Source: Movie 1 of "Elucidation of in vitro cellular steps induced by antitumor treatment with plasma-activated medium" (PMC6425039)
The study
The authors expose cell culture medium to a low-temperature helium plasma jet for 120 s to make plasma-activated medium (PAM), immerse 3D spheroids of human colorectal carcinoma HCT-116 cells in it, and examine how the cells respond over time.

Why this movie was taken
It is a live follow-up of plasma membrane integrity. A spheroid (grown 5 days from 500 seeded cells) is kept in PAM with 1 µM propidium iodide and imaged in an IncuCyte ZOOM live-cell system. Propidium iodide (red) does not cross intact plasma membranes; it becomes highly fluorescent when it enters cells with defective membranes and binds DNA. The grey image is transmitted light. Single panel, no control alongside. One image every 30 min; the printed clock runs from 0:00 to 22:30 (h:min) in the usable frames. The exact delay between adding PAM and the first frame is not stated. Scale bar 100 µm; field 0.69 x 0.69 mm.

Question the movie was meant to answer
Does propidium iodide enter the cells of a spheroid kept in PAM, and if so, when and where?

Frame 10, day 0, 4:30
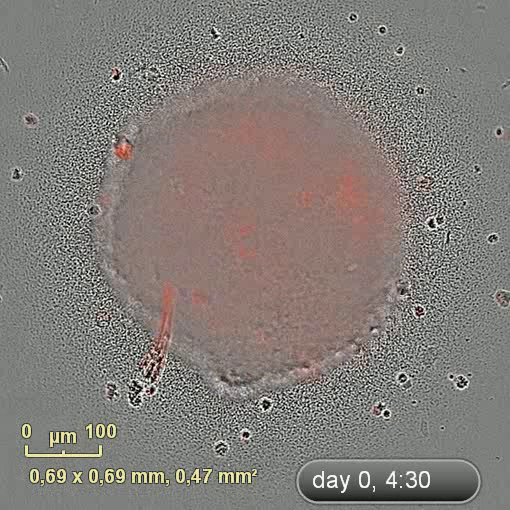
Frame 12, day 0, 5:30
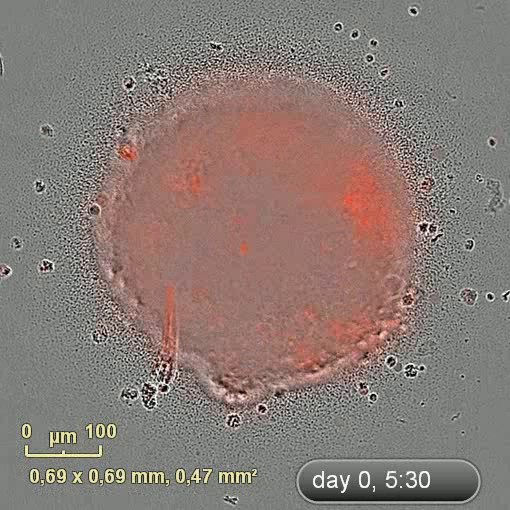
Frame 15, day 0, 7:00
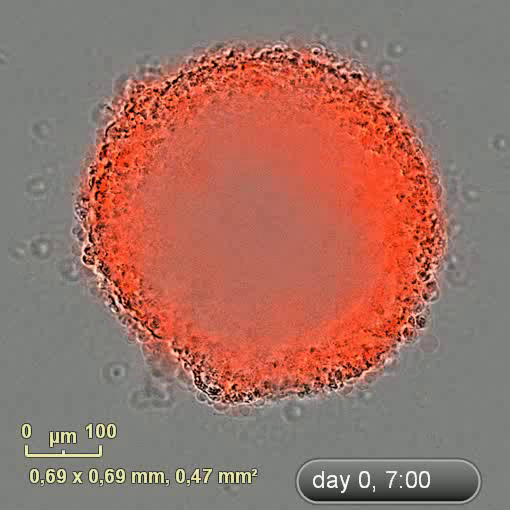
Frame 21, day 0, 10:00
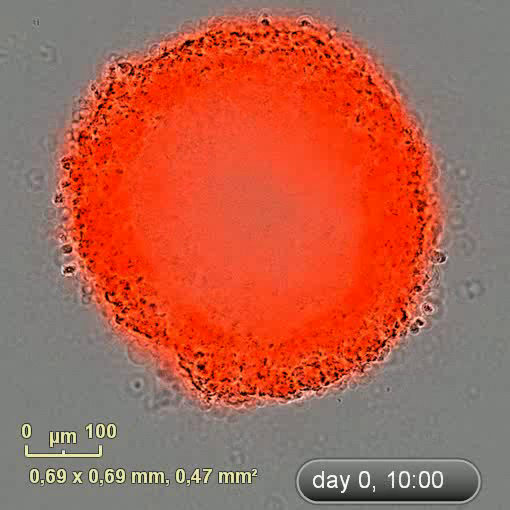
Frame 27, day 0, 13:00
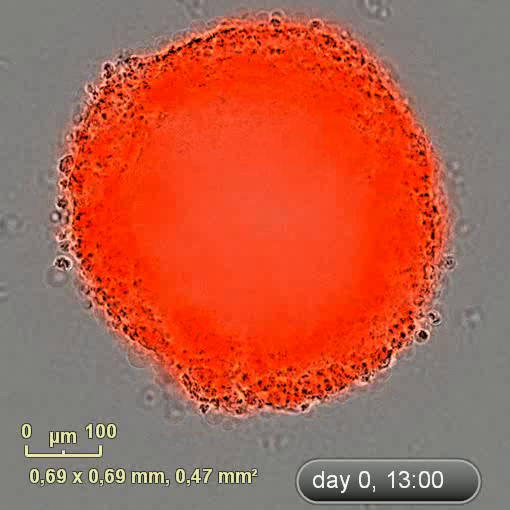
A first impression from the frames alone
The inward staining delay may be set by propidium iodide supply rather than by the order of cell death. Frames show the outer tissue reaching half its final signal near 6:20, the centre near 7:40, and the pale core shrinking gradually until about 12:00. The usual reading is that deep cells rupture later. However, the bath holds only 1 µM dye, and a dense ball of permeable cells offers nucleic acid binding sites that, by a rough estimate assuming diploid cells at tissue density, far exceed that concentration. Reversible binding would slow dye penetration, plausibly giving a lag of about an hour or more even if all cells ruptured together. The movie may therefore record a dye-filling front laid over an earlier or more synchronous death. This would change the answer to 'when and where'.

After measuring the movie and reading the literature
Dye shortage probably does not explain late centre
In one tumour ball the centre turned red about an hour and a half later than the edge, partly because of a saturated display, and the paper's still images with 100 times more dye and a largely unstained core argue against, without excluding, dye shortage hiding an earlier death of the whole ball.

The decisive experiments, dye added to pre-permeabilised spheroids or at several concentrations in the same live assay, do not exist for this movie. It shows one spheroid, with no control movie.

The visual lag is real in the pixels. Red reaches half of its own plateau at 6.42 h in the 170-200 µm ring and 8.17 h in the central 40 µm, and the centre lags in 12 of 12 sectors. Its size is unreliable. By 12.5 h, 92% of that ring's pixels sit at the colour ceiling. Between 6 and 7.5 h centre and shell rise almost in proportion, with a best delay of at most 0.25 h in 4 of 4 rings and 11 of 12 sectors, from four frames. Clipping is not everything: the two least clipped sectors still lag by 1.13 and 1.27 h. A focus jump between frames 12 and 13 spoils the onset, which was patchy and not rim-first: the 110-140 µm ring crossed the lowest level before the rim.

Dye supply is plausible. With assumed constants, a model of a wholly permeable spheroid in 1 µM dye gives a lag of roughly half an hour to a few hours, against under 15 minutes to half-filling at 100 µM. Gradual synchronous rupture even gives a falling then rising centre/edge ratio like the movie's, and my preferred shell-only model does not match the observed ratios. The movie alone therefore cannot exclude the idea.

The paper argues against it. End-point images used 100 µM dye and show darkness at 4 h, a ring at 6 h and a brighter, partly filled disc at 8 h: three single images, incubation time unstated. Caspase signal, which needs no propidium iodide, is also ring-first. After the crown was removed at 24 h the core shown had only scattered red patches, and volume recovers. One result points the other way: ATP is already near 40% at 5 h and about 26% at 24 h, so injury short of rupture may run deeper than the shell.

My reading, inferred, is a dying outer shell seen partly in projection, with display saturation enlarging the lag. Inward recruitment and dye supply may contribute. Whole-ball death hidden by dye shortage is unlikely, about 12%.

The general principle is already in print: delivery-limited Hoechst uptake in spheroids, and HCT116 spheroids kept in dye that was never limiting. The same group reads propidium iodide at 1 µM as depth of death, so a dye-concentration control would still be useful.

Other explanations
(1) Dye supply masks earlier or synchronous whole-spheroid rupture (the finding). For: in my reaction-diffusion model (assumed 1 mM sites, Kd 1 µM, tissue D 150 µm2/s, 80 µl, no convection) shell/centre half-times are 1.63/4.19 h at 1 µM dye (0.51/1.09 h at Kd 10 µM), against under 0.25 h for both, below the model's time grid, at 100 µM. Gradual synchronous rupture in the model makes the centre/edge ratio fall from 1.0 to 0.64 and then rise, a shape like the movie's, and also gives accelerating uptake, so neither early proportionality nor acceleration excludes it. Against: same ring-first sequence at 100 µM, dark at 4 h, caspase ring, largely unstained core at 24 h, patchy onset. Caveats: Fig 4A incubation time not stated, single representative widefield images. About 12% as main cause.
(2) Dye supply slows or compresses a shell-first death. For: the same model. Against: nothing decisive. About 40% as a contributor (can coexist with the best explanation).
(3) Deep cells rupture later, reaching the true core. For: lag in 12 of 12 sectors, also where clipping is low; ATP loss. Against: Fig 4E core, recovery of volume. About 20%.
(4) Display and focus artefact only, with no depth order. For: checks. Against: low-clip sectors lag; independent stills are ring-first. About 5%.

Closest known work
Nearest: PMC6997397 (opened, passages): live propidium iodide in HCT116 spheroids, kept at 5 µg/ml so that it was 'never limiting and could freely diffuse into spheroids'. Same confounder, dye and cell line; heat/radiation instead of PAM, higher dose. PMC1977212 (opened, passages): Hoechst 33342 uptake in spheroids depends on delivery and leaves a depth gradient; different dye, live cells. PMC7140060 (opened, passages): same group, 1 µM propidium iodide after plasma-activated saline, read as depth and rate of cell death; no supply test in the passages I read. PMC4761900 (opened, passages): PAM DNA damage in outermost HCT116 layers, no necrotic core at about 400 µm. PMC8956395 (opened, passages): dead cells around and in the core of lung spheroids after PAM, a contrary spatial result. PMC13206504 (opened, passages): warns of limited propidium iodide penetration. PMC5007472 and PMC8382712 (opened, passages): not informative here. Left as new: only the untested suggestion that 1 µM supply shapes these PAM curves.

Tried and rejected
Clipping as the sole cause of the lag: rejected, least clipped sectors still lag. Centre/edge proportionality or accelerating uptake as proof against dye supply: rejected, supply models reproduce both. Model ratios as a way to choose between shell-only and whole-spheroid death: rejected, none fits the observed level and constants are assumed. Medium red near the spheroid as depletion readout: rises by up to about 6 units at 300-320 µm, probably glow or edge, uninformative. Radius growth 234 to 268 µm: mask follows glow and threshold, not used. Last frame is a repeat of frame 46, excluded.

